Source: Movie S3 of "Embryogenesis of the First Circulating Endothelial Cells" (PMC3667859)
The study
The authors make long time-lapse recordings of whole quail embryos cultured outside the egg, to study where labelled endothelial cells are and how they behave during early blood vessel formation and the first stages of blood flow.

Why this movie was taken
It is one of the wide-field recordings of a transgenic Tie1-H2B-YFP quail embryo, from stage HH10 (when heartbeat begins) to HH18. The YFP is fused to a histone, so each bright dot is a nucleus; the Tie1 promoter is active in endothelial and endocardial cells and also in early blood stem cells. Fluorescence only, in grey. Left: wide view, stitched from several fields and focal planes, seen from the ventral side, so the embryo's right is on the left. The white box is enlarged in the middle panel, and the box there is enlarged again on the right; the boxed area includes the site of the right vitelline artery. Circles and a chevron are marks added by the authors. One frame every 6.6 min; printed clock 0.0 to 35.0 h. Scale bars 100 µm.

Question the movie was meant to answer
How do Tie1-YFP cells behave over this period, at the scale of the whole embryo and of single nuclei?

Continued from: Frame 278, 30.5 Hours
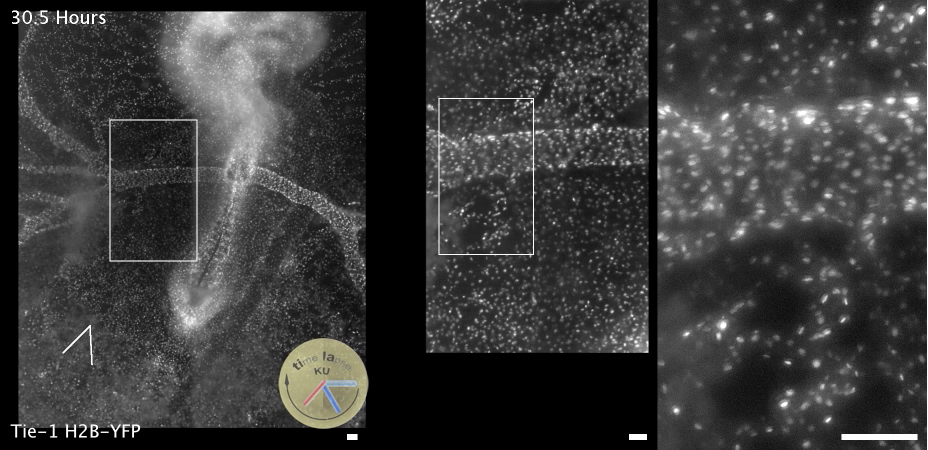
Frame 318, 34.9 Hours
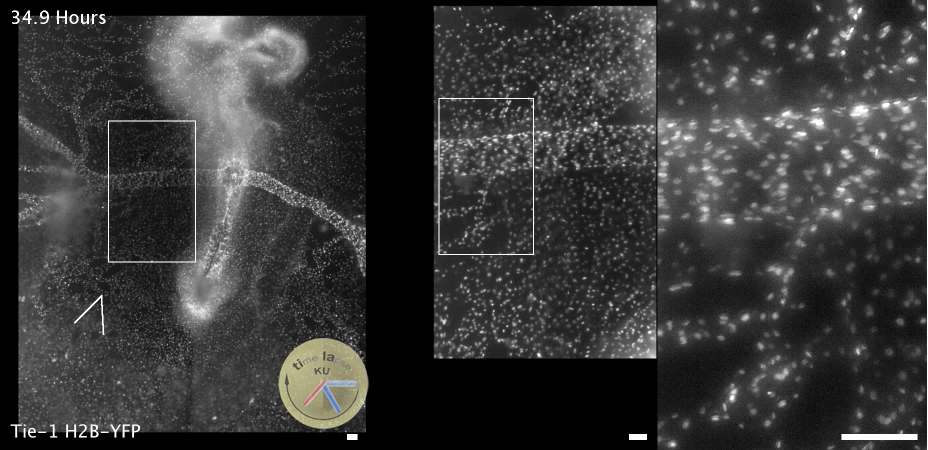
The right vitelline artery regains a posterior connection, so its separation from the plexus, which I called finished at about 25 h, was only temporary. The small projection and the cord behind it draw into line. Tie1-positive nuclei bridge the gap from about 31.9 h, form a nearly continuous chain by 32.7 h, and by 34.1–34.9 h line a slim neck that widens where it joins the trunk. Endothelial cells are probably migrating along a surviving thin strand or matrix track, although sprouting from either end would look similar. Whether a lumen has opened, or blood enters it, cannot be told from nuclei.

The loose cells behind the trunk sort with it: by 33.4 h they gather into a lateral cord meeting the neck, and by 34.9 h this cord and the oblique one posterior to it show paired rows of nuclei, suggesting narrow tubes. Along the trunk, the lateral posterior margin straightens by 32.7 h and stays smooth, while its calibre changes little. Local branching thus remains plastic beside a stable artery.

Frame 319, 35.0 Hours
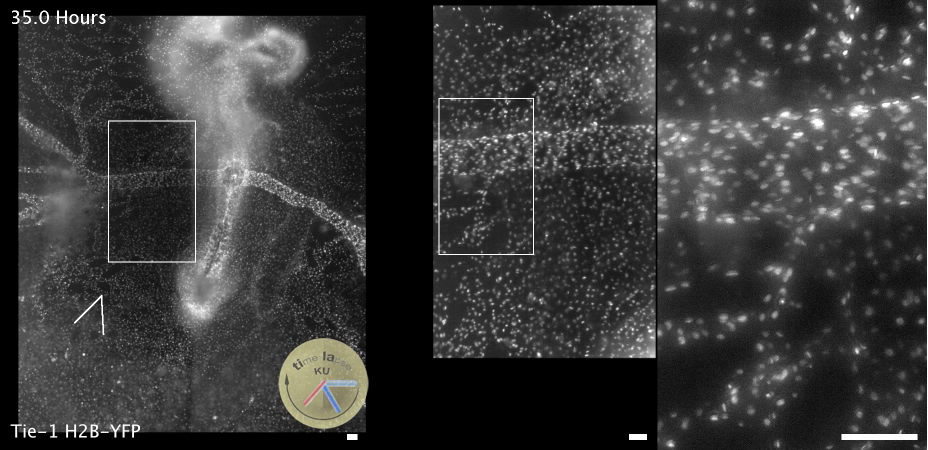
The right vitelline artery and its regained posterior connection hold through this last interval of about 7 minutes. Over nine in ten Tie1-positive nuclei keep their place relative to their neighbours in both walls, and the few nuclei lining the slim neck shift by no more than a few micrometres. The bridge is therefore not a one-frame alignment, though its lumen and any blood flow remain unresolved.

One cell inside the trunk outline, near its medial end in the enlargement, carries a short, very bright bar of chromatin in both frames. It resembles a metaphase plate, but the bar has been there since about 34.3 h, some 40 minutes, without splitting, whereas the wall cell that divided near 28.3 h held its plate for only about two frames. A thin nucleus seen edge-on is therefore the likelier reading; a delayed division or condensed dying chromatin remains possible.

The recording thus ends with a stable trunk whose wall cells stay in place over minutes, while the side branches behind it were remodelled over hours.

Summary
Endothelial cells first build an interconnected mesh, then reorganise it into a hierarchy of arteries and branches. At 0.0 h, Tie1-positive nuclei form a dense plexus around avascular islands, with no vitelline trunk. The islands open by about 2 h and partly close between about 5 and 6.6 h. From 7.4 h, a remnant lengthens into a cleft. The left vitelline trunk is recognisable by 11.0 h. The right one shows both margins near the axis from about 13 h and has well-defined walls by 18.8 h, probably through fusion and regrouping of plexus channels. Near the axis the right artery narrows by about a third, from roughly 200–225 µm at 13–15 h to about 145 µm at 25 h, mostly from its anterior side, then changes little. A posterior side branch thins and parts by 23.0 h, and its stump is absorbed by about 24 h. A chain of cells bridges the gap again from about 31.9 h and persists to 35.0 h. Wall cells can still divide, as one does at 28.0–28.3 h. Flow probably contributes, since in mouse yolk sac the widening of the vitelline artery by migration and fusion depends on it [PMC4138559], but nuclei alone cannot show blood, lumens or force.

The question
The movie answers partly. At the whole-embryo scale it is clear: Tie1-positive cells go from a scattered plexus (0.0 h) to paired lateral trunks with branches (11.0, 23.0, 35.0 h), while caudal clumps present from the start, circled at 10.0–20 h, disperse and nuclei come to rim the axis tip. At the single-nucleus scale, cells become less mobile: about 80% stay within 6 µm of the position their neighbours predict over 6.6 min in the first hours, against 90–94% after 25 h, although focus contributes. Three marked cells (0.0–3.7, 5.5–6.6 and 6.8–7.7 h) all move laterally in bouts, pausing and then advancing; the first two each advance 35–40 µm in one frame. The chevron shows a direction and follows no cell. Endothelial and blood identity, complete lineages and division rates remain unresolved.

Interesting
1. Some marked cells jump 35–40 µm in 6.6 min (near 3.2 and 6.5 h) between pauses. That is about 0.1 µm/s, too slow for free blood and far faster than neighbouring wall cells, so loosely attached cells may roll or be nudged along lumens. Confidence in the steps is fair, since the mark's identity must be trusted across each jump; the cause is a guess. Imaging every few seconds with a dye in the lumen, with and without heartbeat, would test it.

2. The left vitelline trunk consolidates before the right, by about two hours (11.0 versus about 13 h). This could reflect embryonic asymmetry or unequal early flow. Confidence in the timing is moderate, since focus and field position differ, but low in the cause. Several embryos could be compared with blood-flow tracking, including embryos with a reversed heart loop.

3. The cleft bounding the right artery opens before its trunk is distinct (7.4–11.0 h). Loss of links to the posterior plexus, or tissue tension, may help define the vessel's edge. The order is fairly certain; the causal role is a guess. Matrix and endothelial membranes could be imaged together, and the cleft's borders cut or the heartbeat stopped.

4. The posterior branch breaks by 23.0 h, yet cells bridge the same region from about 31.9 h. A residual matrix sleeve might guide regrowth. The nuclear rearrangement is fairly certain; reuse of the old path and an open lumen are not. Labelled basement membrane, mosaic cell tracking and injected dye would test this.

